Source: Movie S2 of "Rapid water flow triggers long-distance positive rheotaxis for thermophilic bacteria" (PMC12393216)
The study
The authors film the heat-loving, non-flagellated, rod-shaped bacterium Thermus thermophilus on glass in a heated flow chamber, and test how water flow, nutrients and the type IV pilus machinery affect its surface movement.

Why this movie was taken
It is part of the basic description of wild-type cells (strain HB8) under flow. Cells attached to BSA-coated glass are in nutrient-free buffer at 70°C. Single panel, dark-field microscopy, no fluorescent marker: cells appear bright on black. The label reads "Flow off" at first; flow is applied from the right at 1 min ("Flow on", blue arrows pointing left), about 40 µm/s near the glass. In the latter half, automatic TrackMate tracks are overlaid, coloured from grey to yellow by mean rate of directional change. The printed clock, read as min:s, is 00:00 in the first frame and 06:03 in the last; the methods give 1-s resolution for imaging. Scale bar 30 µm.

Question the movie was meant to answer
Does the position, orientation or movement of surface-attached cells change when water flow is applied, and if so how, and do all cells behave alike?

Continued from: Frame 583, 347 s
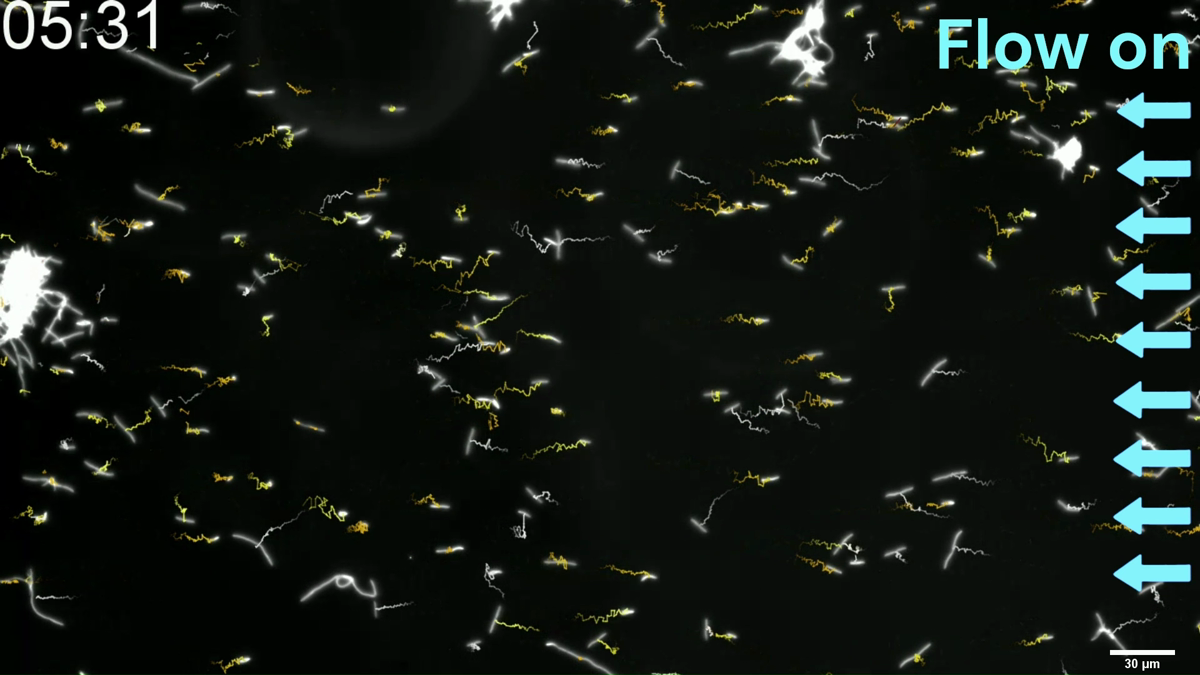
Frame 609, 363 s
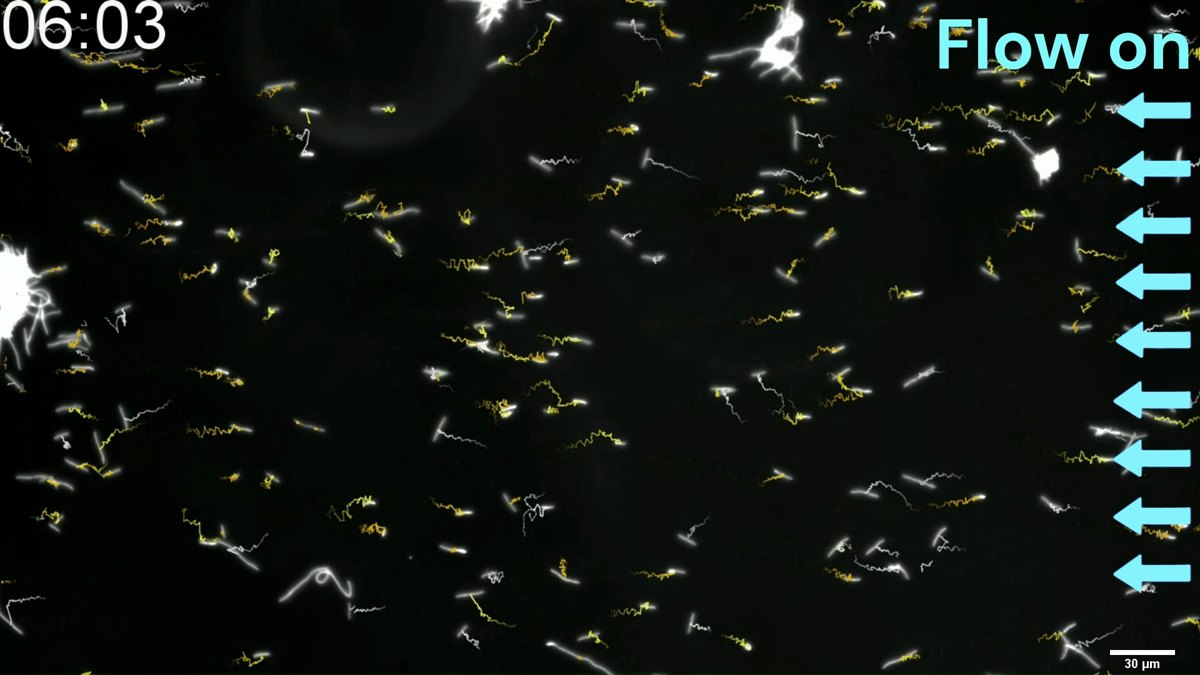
Two-way traffic lasts to the end, and the turning scores now separate its two sides. Flow-aligned cells still climb, one toward the lower edge by about 18 µm and one near mid-field by about 14 µm, on jagged, mostly high-turning tracks. Crosswise rods slip about 12-13 µm on smoother ones. Low turning therefore mainly marks slipping here, opposite to my forecast. Probably each catch and release at one pole jerks a climbing cell, whereas holding near both ends steadies a broadside rod.

Cells can still change sides: one crosswise rod near the upstream edge swings into line between 05:53 and 06:03 about its upstream end, as in the first showing. Another short cell leaves a slipping rod and gains about 12 µm upstream.

The looped filament slips about 9 µm as its loop opens; the stuck cell stays put. Flow thus orients many cells without directing all, and passive pivoting plus pilus retraction could suffice, without flow sensing.

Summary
Thermus thermophilus lacks flagella and probably crawls as type IV pili extend, grip the glass and retract; the pili themselves are unseen. In still buffer (00:00-01:00), cells crawled in many directions. Many flat rods moved sideways on smooth paths at up to about 0.5 µm/s, mostly toward the later downstream side, while compact, upright or tilted cells wandered in knots. Flow began near 01:00 without immediately reorganising the population, although crosswise rods soon slipped about twice as fast. From about 01:30, compact cells rose from about five to twenty-five, and some advanced upstream. Between about 01:40 and 03:00, the share of cells lying near the flow axis rose from about half to more than three quarters. Two-way traffic then lasted to 06:03: roughly fifty tracked cells climbed and forty slipped in each stretch of about a minute. Short aligned cells climbed jaggedly, often at 0.3-0.5 µm/s, while crosswise rods, long cells and clumps slipped downstream and a few cells stayed fixed. Probably drag swings a cell held by one pole into line, and pili at that pole then haul it upstream. Rods held near both ends may resist pivoting. The tracked half replays the same cells, so it is not an independent repeat.

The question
Yes: position, orientation and movement all change under flow, but cells do not respond alike. Random orientations at 00:00 give way to many short, flow-aligned cells by about 03:00. At 01:46 the tracks of compact cells still wander; by 06:03 many run upstream, while crosswise rods trail smooth downstream paths. The movie answers clearly that behaviour changes and splits. It answers how only partly: it shows tipping, pivoting and opposed travel, but not pili. Downstream movement had already begun in still buffer, so slipping cannot be assigned wholly to the applied flow, though flow speeds it up. Without a parallel no-flow recording or later flow-off period, some drift with time also remains possible.

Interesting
Flat rods travel broadside before flow, and crosswise ones go downstream about six times as often as upstream. Pili from both poles may pull towards the same side, but only a bias such as a weak residual current would give them a shared direction. In another movie of this study, the few cells lacking both retraction ATPases stay almost in place through three minutes of the same flow, so slipping, too, may need working pili. Drifting beads in a sealed chamber and labelled pili would separate these explanations.

The population takes tens of seconds to reorganise, although drag acts almost at once. Pilus release and regrip may set the delay; a sensing pathway is possible but not needed. I am confident of the delay, not of its cause. Stepping flow on, off and reversed, in wild type and retraction mutants, would help.

Length and orientation together sort the cells. Aligned cells that look shorter than about 12 µm climb about four times in five, longer aligned ones mostly hold level or slip, and long crosswise ones nearly always slip; tilt may shorten some climbers in view. Yet single cells change sides: near 04:11 a climbing rod swings crosswise and stops climbing, while near 05:18 and between 05:53 and 06:03 rods swing into line, the earlier one then climbing. Attachment geometry probably decides direction at each moment, and longer bodies may more often be held at both ends or feel more drag. Labelling pili and measuring true length and pivot pole across many cells would test it.

